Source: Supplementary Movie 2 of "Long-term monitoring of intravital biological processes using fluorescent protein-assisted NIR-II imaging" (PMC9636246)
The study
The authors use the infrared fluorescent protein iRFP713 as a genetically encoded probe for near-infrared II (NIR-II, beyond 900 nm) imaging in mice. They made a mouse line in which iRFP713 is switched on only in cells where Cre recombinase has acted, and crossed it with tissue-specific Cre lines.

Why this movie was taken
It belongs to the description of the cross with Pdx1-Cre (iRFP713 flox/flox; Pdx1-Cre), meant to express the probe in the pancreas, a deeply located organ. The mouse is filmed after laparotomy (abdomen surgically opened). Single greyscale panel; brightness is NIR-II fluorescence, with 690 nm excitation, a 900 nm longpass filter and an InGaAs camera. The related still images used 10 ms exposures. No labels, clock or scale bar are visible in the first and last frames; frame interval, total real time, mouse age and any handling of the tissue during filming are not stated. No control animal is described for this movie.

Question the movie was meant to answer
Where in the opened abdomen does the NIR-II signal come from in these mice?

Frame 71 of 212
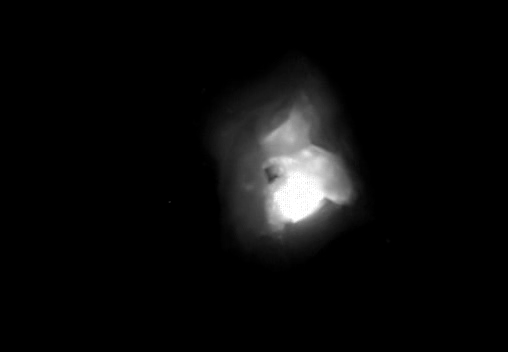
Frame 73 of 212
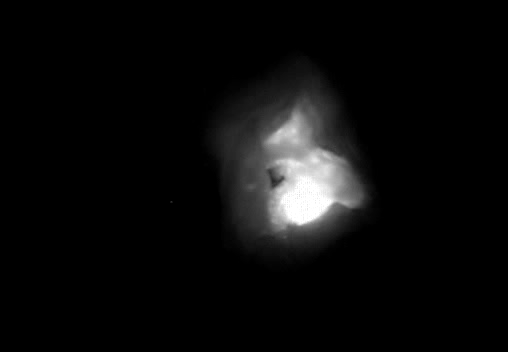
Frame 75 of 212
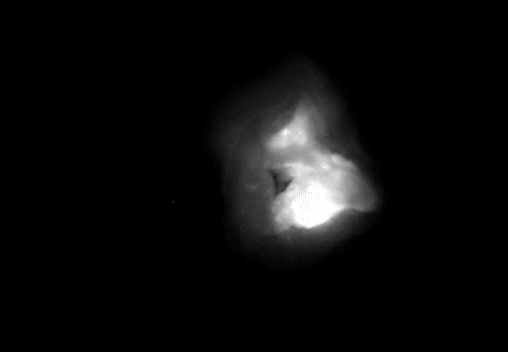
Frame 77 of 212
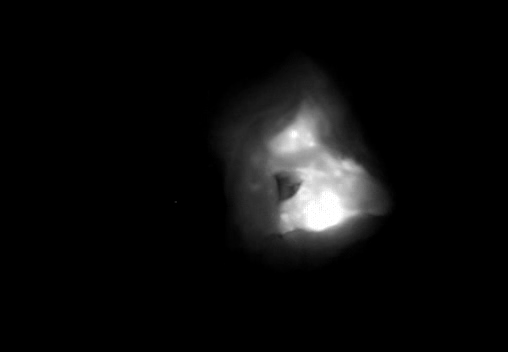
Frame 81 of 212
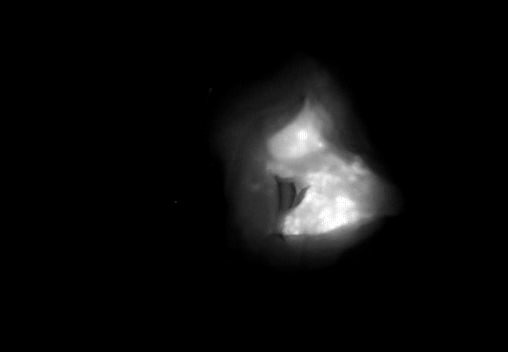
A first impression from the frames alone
Upper tissue switches within a few frames from a dim, smooth state to a bright state with foci, and never switches back. Seen: the upper tissue is grey and nearly featureless at frames 55-67. Between frames 71 and 73 it brightens and shows foci, it is strongest at about 77-87, and it stays clearly brighter than before through frame 212, although the side lobe has returned close to its slack position. The earlier pulls (10-43) gave only a brief rim and modest brightening. Inference: reversible thinning or tilt should have undone itself on release, so a one-way rearrangement is more likely. A weakly fluorescent layer (mesentery, fat, gut wall or a liver edge) may have slipped off the tissue, or the tissue may have flipped to show another face. Expression or biliverdin loading could not change this fast. The upper piece may be a second pancreatic region that was hidden at first, so apparent signal extent in an opened abdomen would depend on handling history.

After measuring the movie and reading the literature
Pulling abdominal tissue leaves a patch brighter
In one opened mouse with a glowing pancreas, the largest of three pulls on the tissue left a dull patch about a quarter brighter and sharper after release, most likely because the patch ended up less covered or better presented to the camera, though which of these happened could not be tested.

The cause cannot be tested with this file: there is no white light, depth information, repeat pull, second animal or histology, and the paper's only other movie shows closed newborn mice. What can be said concerns one patch in one animal.

The opened abdomen shows a partly saturated sheet that is pulled to the right three times, with a triangular patch above it. After the third and largest pull the patch is brighter and stays so: 153 grey levels before, 195 late. All 113 frames from 100 on exceed all 13 frames from 57 to 69. The dim band, side lobe and flank change by 4% or less, so lamp and display are not responsible. Only 1 of 3 pulls did this strongly; the first left the patch 7% dimmer and the second about 12% brighter.

The first reader's wording needs correction. The rise is smooth and follows the pull, and about two thirds of the peak rise is kept. The dull state was not the original: early frames held a sharp focus that faded with the first pull, returned on release and was lost in the second.

The favoured explanation, at about 55%, is that the patch became less covered. Its outline is nearly the same as before, but it is brighter and its lower edge is much steeper, as if less scattering tissue lay above it; light was not merely moved sideways. Several measurements do not favour this over a local lift or tilt, at about 35%. No sliding layer is visible. The bright boundary travelled 17 pixels in the pull but came back. Patch and band moved together. A mild warp and a gain of 1.22 map the early patch onto the late one as well as onto earlier frames, and the pattern residual is no larger than before the pull. Closer focus could also sharpen an edge.

The patch is probably pancreas, but that is inferred: the paper's laparotomy still labels two bright spots as pancreas, and mouse pancreas has separate lobes. Stomach is nearly dark even in whole-body expressers; duodenum was not tested.

The paper does not describe the brightening in the passages read, though it names depth as a factor. Hidden fluorescent signal under covering tissue is already reported in pancreatic surgery, and positioning alone shifts a phantom signal by 20-35%. What remains is a small, ordinary example and a caution about single laparotomy images.

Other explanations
1. Same tissue lifted, tilted or brought nearer to focus and laser, held by friction or adhesion (about 35%). For: warp plus gain fits (R2 0.963); band and patch move together; steeper edges could be focus. Against: the dim band beside it did not brighten (0.965), so the lift would have to be very local. Not separable from uncovering, and both may act.
2. Tissue flipped to show another face (about 5%). Against: outline kept, fine-texture correlation 0.75 with the early patch; for: this is below the 0.90-0.94 seen among quiet frames 40-69, so some texture is new.
3. Lamp, exposure or display step (<2%): flank 1.01-1.02, band 0.965, no step.
4. Stray light from the saturated sheet (about 2%): intervening band did not brighten; patch is bright at frame 81 when the saturated area is smallest (0.16% of image).
5. iRFP713 amount, biliverdin or photochemistry (<1%): rise tracks the pull; too fast for expression (established knowledge; frame interval not stated).
6. Breathing or peristalsis (<2% as cause): bumps are transient.
7. Identity: duodenum or stomach expressing through Pdx1-Cre, or food (about 25%; separate from the cause). Stomach is barely above control even in EIIa-Cre mice, against stomach; duodenum was not tested. Authors say food autofluorescence is undetectable at their exposures.

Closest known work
Nearest: PMC6132431 (opened): in fluorescence-guided pancreatic cancer surgery two false negatives were attributed to overlying blood or tissue blocking a ~700 nm signal. Same: covering tissue hides real signal in an opened abdomen. Different: human tumours, antibody dye, no change followed over time. Left as new: only one frame-by-frame example, in a Pdx1-Cre iRFP713 mouse, of brightness that stays raised after a pull; its cause is unproven.
PMC8091726 (opened): iRFP tumours; moving a phantom in height, rotation and depth varied its signal by 20-35% across platforms; chest wall attenuates iRFP. The 27% here is within that range. Different: phantom, closed body.
PMC3128080 (opened): mouse pancreas has duodenal, splenic and gastric lobes; gives a possible identity for separate patches. No live imaging.
PMC9636246 (source, opened). Searches in checks found no report of this exact event; those other hits were not opened.

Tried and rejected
Unregistered ROI values were discarded because phase correlation returned zero horizontal shift while the body moved about 10 px; the flank spot agrees with an independent speck. The edge detector failed at frames 49-67, where no dim band exists between patch and sheet. My earlier arguments that the gain residual and the travelling boundary support lasting uncovering are withdrawn: the residual is as large before the pull and the boundary returns. The idea that light was only redistributed sideways was tested and not supported. Lamp step, splice, saturation, sheet glow and breathing were checked and rejected as the cause. A clean one-way switch from an original dim state was rejected.

